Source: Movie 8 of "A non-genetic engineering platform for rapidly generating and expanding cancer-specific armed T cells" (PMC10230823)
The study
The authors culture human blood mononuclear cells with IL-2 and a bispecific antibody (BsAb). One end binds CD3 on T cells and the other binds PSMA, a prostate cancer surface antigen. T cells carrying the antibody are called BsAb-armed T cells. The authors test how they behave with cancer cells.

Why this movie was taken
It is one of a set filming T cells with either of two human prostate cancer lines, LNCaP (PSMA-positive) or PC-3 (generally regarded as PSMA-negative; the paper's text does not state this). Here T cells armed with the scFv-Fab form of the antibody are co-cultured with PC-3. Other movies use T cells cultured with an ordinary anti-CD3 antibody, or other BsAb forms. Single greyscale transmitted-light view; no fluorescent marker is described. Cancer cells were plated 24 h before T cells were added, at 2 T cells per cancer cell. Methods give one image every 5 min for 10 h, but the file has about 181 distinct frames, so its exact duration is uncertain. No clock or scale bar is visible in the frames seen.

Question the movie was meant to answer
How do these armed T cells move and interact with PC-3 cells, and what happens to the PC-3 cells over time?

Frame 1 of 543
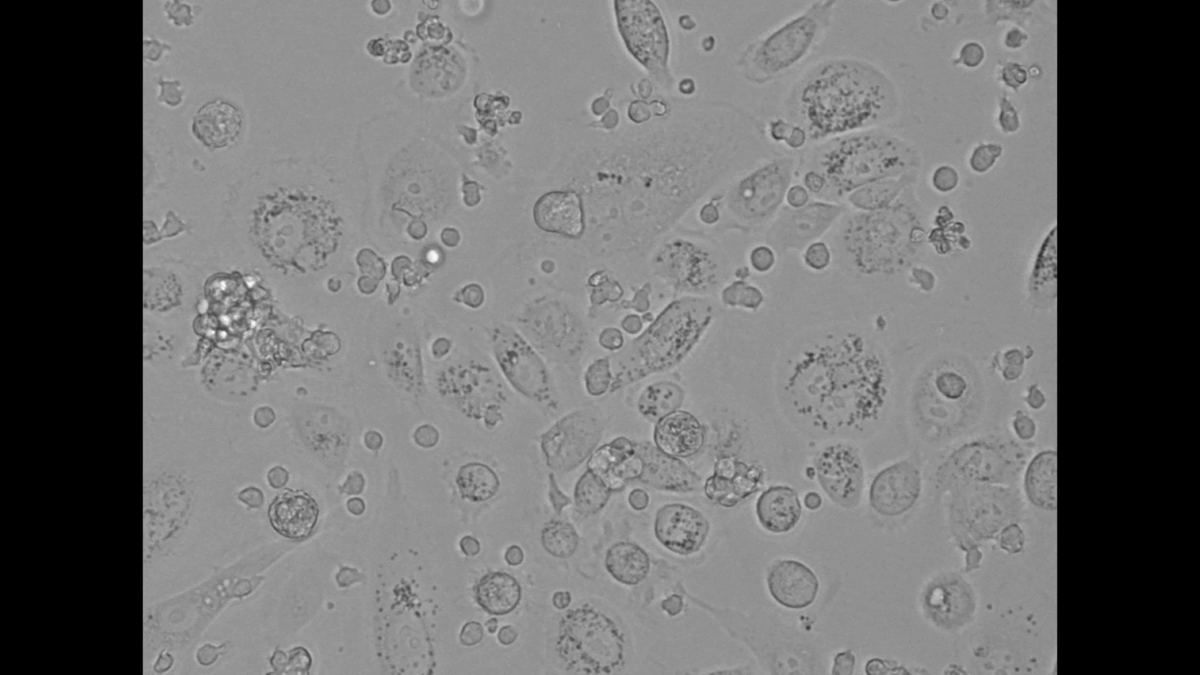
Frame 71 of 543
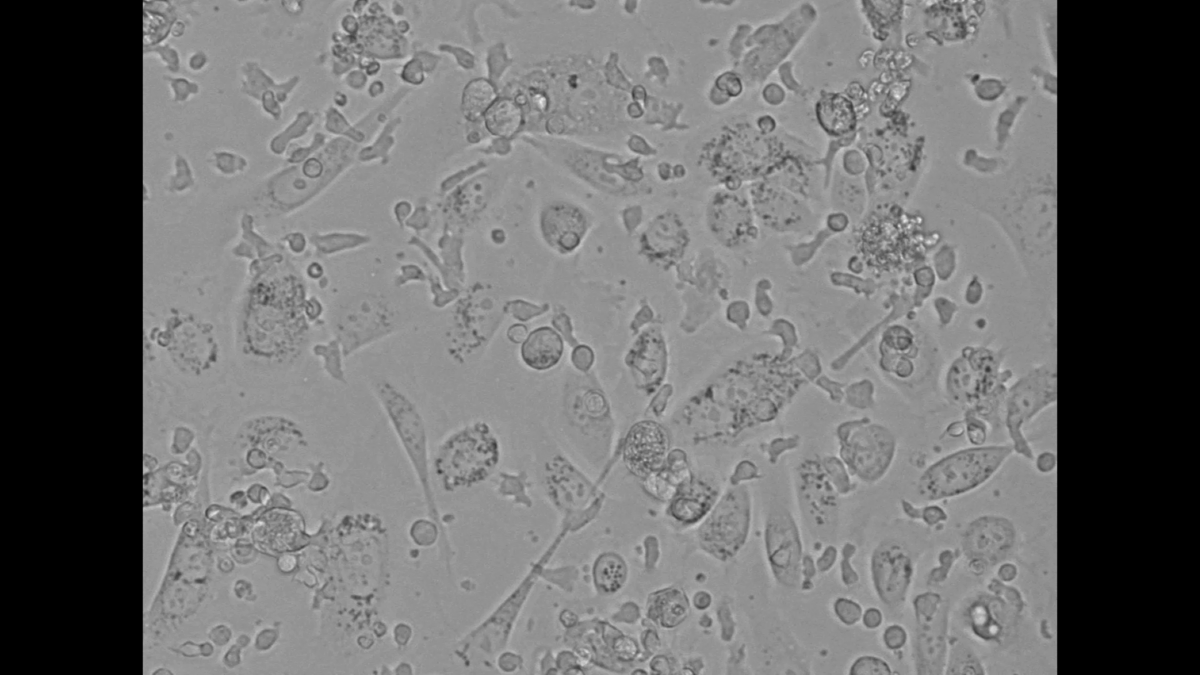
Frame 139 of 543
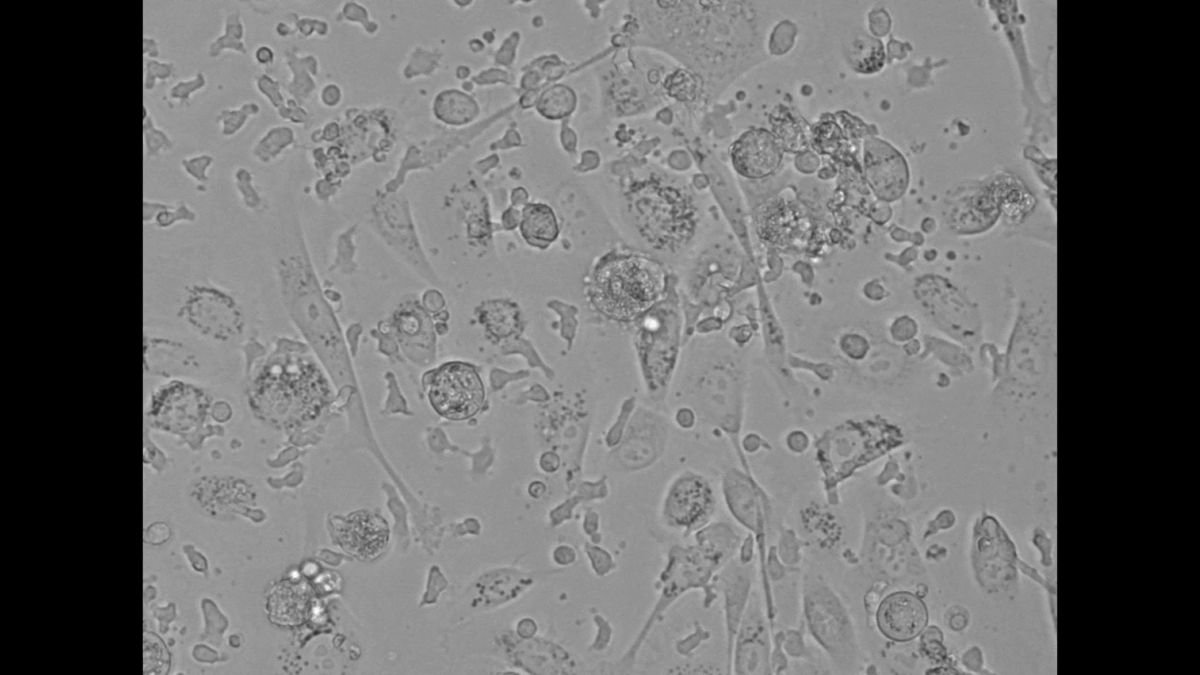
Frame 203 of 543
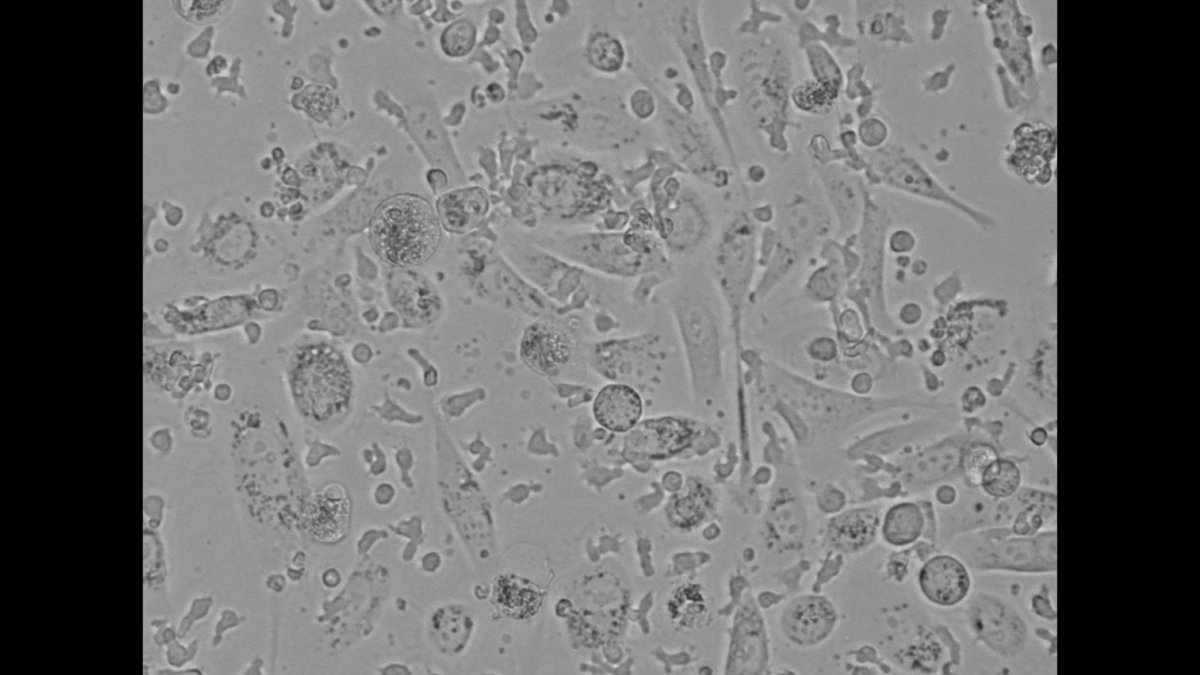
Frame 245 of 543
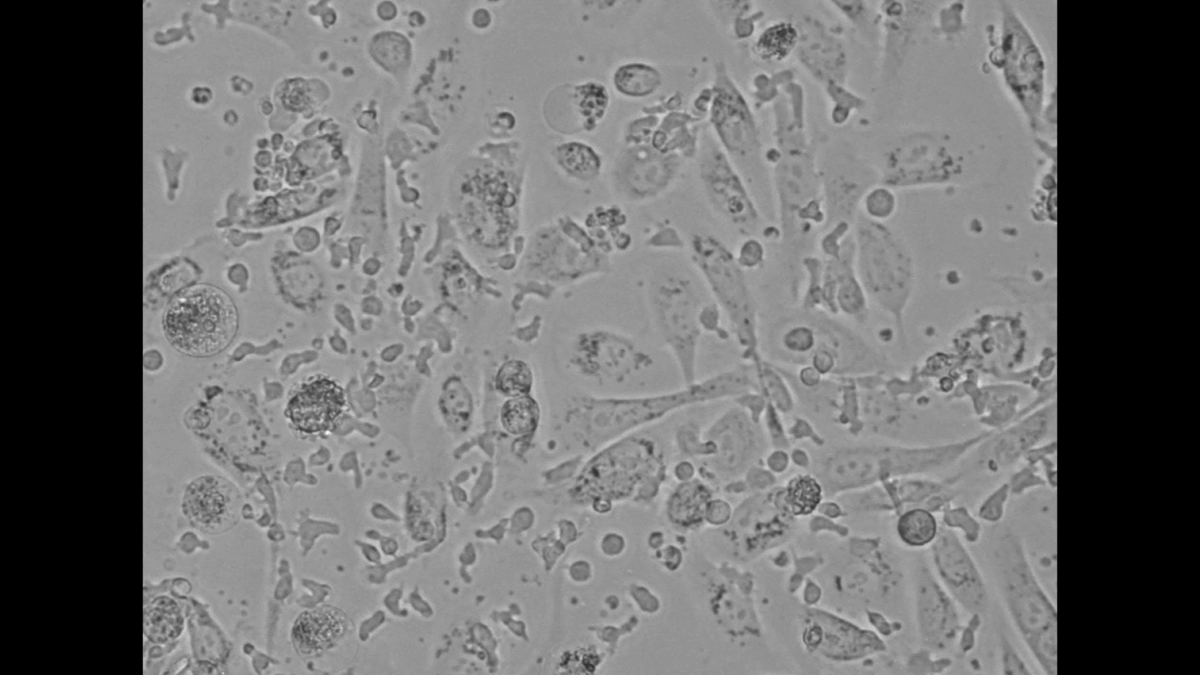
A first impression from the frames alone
One PC-3 cell appears traceable from repeated early T-cell contact, through new bright inclusions, to a late collapse. Seen: what looks like the same granular cell has T cells against its margin in several frames from 16 to 93. At 31, fine strands lie between its edge and a small cell. By 109-139, several bright round inclusions sit along its upper edge. They become less obvious by 170-203, and the cell narrows at 232 and is a dense blistered body at 245. Established: in other systems, sublethal cytotoxic hits can accumulate and kill after a delay, and large vacuoles can follow membrane repair, macropinocytosis or engulfment of debris. Inference: the notes looked for a T-cell cluster just before collapse, so an accumulated, delayed effect of brief contacts would have been missed. Uptake of debris, since blistered bodies lie nearby at 78, or unrelated stress could also explain the inclusions. The link is one cell followed in sparse frames.

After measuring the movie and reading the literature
Bright bubbles in one cancer cell before death
One prostate cancer cell really can be followed from early T-cell contacts, through bright bubbles that appear and mostly fade, to a sudden collapse, but with one such cell, a second cell that collapsed without bubbles and no T-cell-free film, the movie cannot show that contacts or bubbles led to the death.

What is missing comes first. There is no film of PC-3 cells alone, no usable film with unarmed T cells, no damage or caspase reporter and no blinded contact count, so the proposed cause is untested.

The observation itself holds. Followed through every distinct image, it is one cell. A spread, granular cell is touched by crawling T cells in about 70 of 78 images. At 88-91 small bright dots appear along its upper margin, where T cells had just been crossing. They enlarge in place, break up or shrink after 130, and small remnants last to about 223. Bright area rises to 136 px at 121 and falls to 13 px at 172 without a matching field-wide change. Between 232 and 235 the attached cell becomes a dense, blebbing ball that goes on blebbing until it leaves. The form suggests apoptosis; no marker proves it.

The chain from contacts through inclusions to death is not supported by the few comparisons available. Of two collapses followed, one had no bright inclusions. Two inclusion-bearing cells in Movie 7 did not collapse during 40 and 42 intervals, which is shorter than the 49 intervals in the focal cell, so they do not prove that inclusions are harmless. Two granular cells in this movie were repeatedly contacted and did not collapse while followed. Against my reading, the two collapsed cells had somewhat higher eye-scored contact (about 70/78 and 28/33) than the ring cell that survived (about 31/45), and small inclusions persisted nearly to the end. Two cells against two, in different time windows, cannot settle this. Contact is also common by chance at this T-cell density (an overestimate).

The simplest reading, at about 55%, is vacuole-like inclusions that swelled and shrank in a carcinoma cell that later died, without a demonstrated link. Debris uptake, a shared stress and accumulated T-cell hits remain possible. The paper says T cells did not attack PC-3 and reports near-zero PC-3 cytotoxicity; its figure S6 image was not seen, only its legend.

PC-3 vacuoles and blebbing death are known under drug stress, and additive killing is known for antigen-specific T cells. What is left is one well-followed cell history.

Movie 6, labelled as T cells with PC-3, has flat merging cells, the LNCaP movie's frame format and massive death. It may be mislabelled, which I infer from appearance alone, and it was set aside.

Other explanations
1. Accumulated sublethal T-cell hits (about 15%). For: serial contacts, delayed abrupt blebbing death, slightly higher contact scores in the 2 collapsed cells. Against: 2 contacted cells did not collapse while followed; near-zero PC-3 cytotoxicity and granzyme B and perforin close to the OKT3-T level in the paper. Untested.
2. Uptake of debris from dying cells (about 15%). For: bright debris close by in frames 1-25. Against: inclusions start as dots and grow; no particle seen entering. Lipid droplets cannot be separated in transmitted light.
3. One common culture stress causing both inclusions and death (about 10%). For: other PC-3 cells balloon or collapse in all four armed-T/PC-3 movies. Untestable without PC-3-alone film.
4. Tracking error or focus artefact (<3%): checked in checks.
5. Mitotic rounding at 235 (<3%): persistent coarse blebs over eight images, no division seen before it leaves.

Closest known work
Nearest opened: PMC4679176 (passages), PC-3 time-lapse under plumbagin with vacuolisation, cannibalism, entosis, blebbing and reversible oncosis. Same: PC-3 vacuoles and mixed fates. Differs: drug stress, no T cells. PMC8410835 (opened, passages), additive cytotoxicity. Same: serial contacts, delayed apoptosis. Differs: antigen-specific CTL with perforin-dependent calcium reporters. Left as new: only the fully followed history of one cell in T-cell co-culture.
Abstracts only: PMC4445067 (curcumin vacuolation, PC-3M; apoptosis in PC-3), PMC4329815 (methuosis; here vacuoles shrank before death), PMC6695441 (non-professional phagocytosis), PMC5570333 (bispecific bystander killing).

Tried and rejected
Template tracking held for cell C, lost neighbour A at 253 and cell B at its collapse; A was re-followed by waypoints and B checked in a wide crop. The blob count gave about 250-260 per frame in Movies 7, 9 and 10 and was dropped as a comparison. The T-cell detector marks cancer-cell interiors, so counts are upper estimates. My first draft said survivors were touched just as much and that inclusions are not sufficient for collapse; the eye scores and follow-up times do not support either, so both were withdrawn. Death rates per movie were not counted: no valid control.

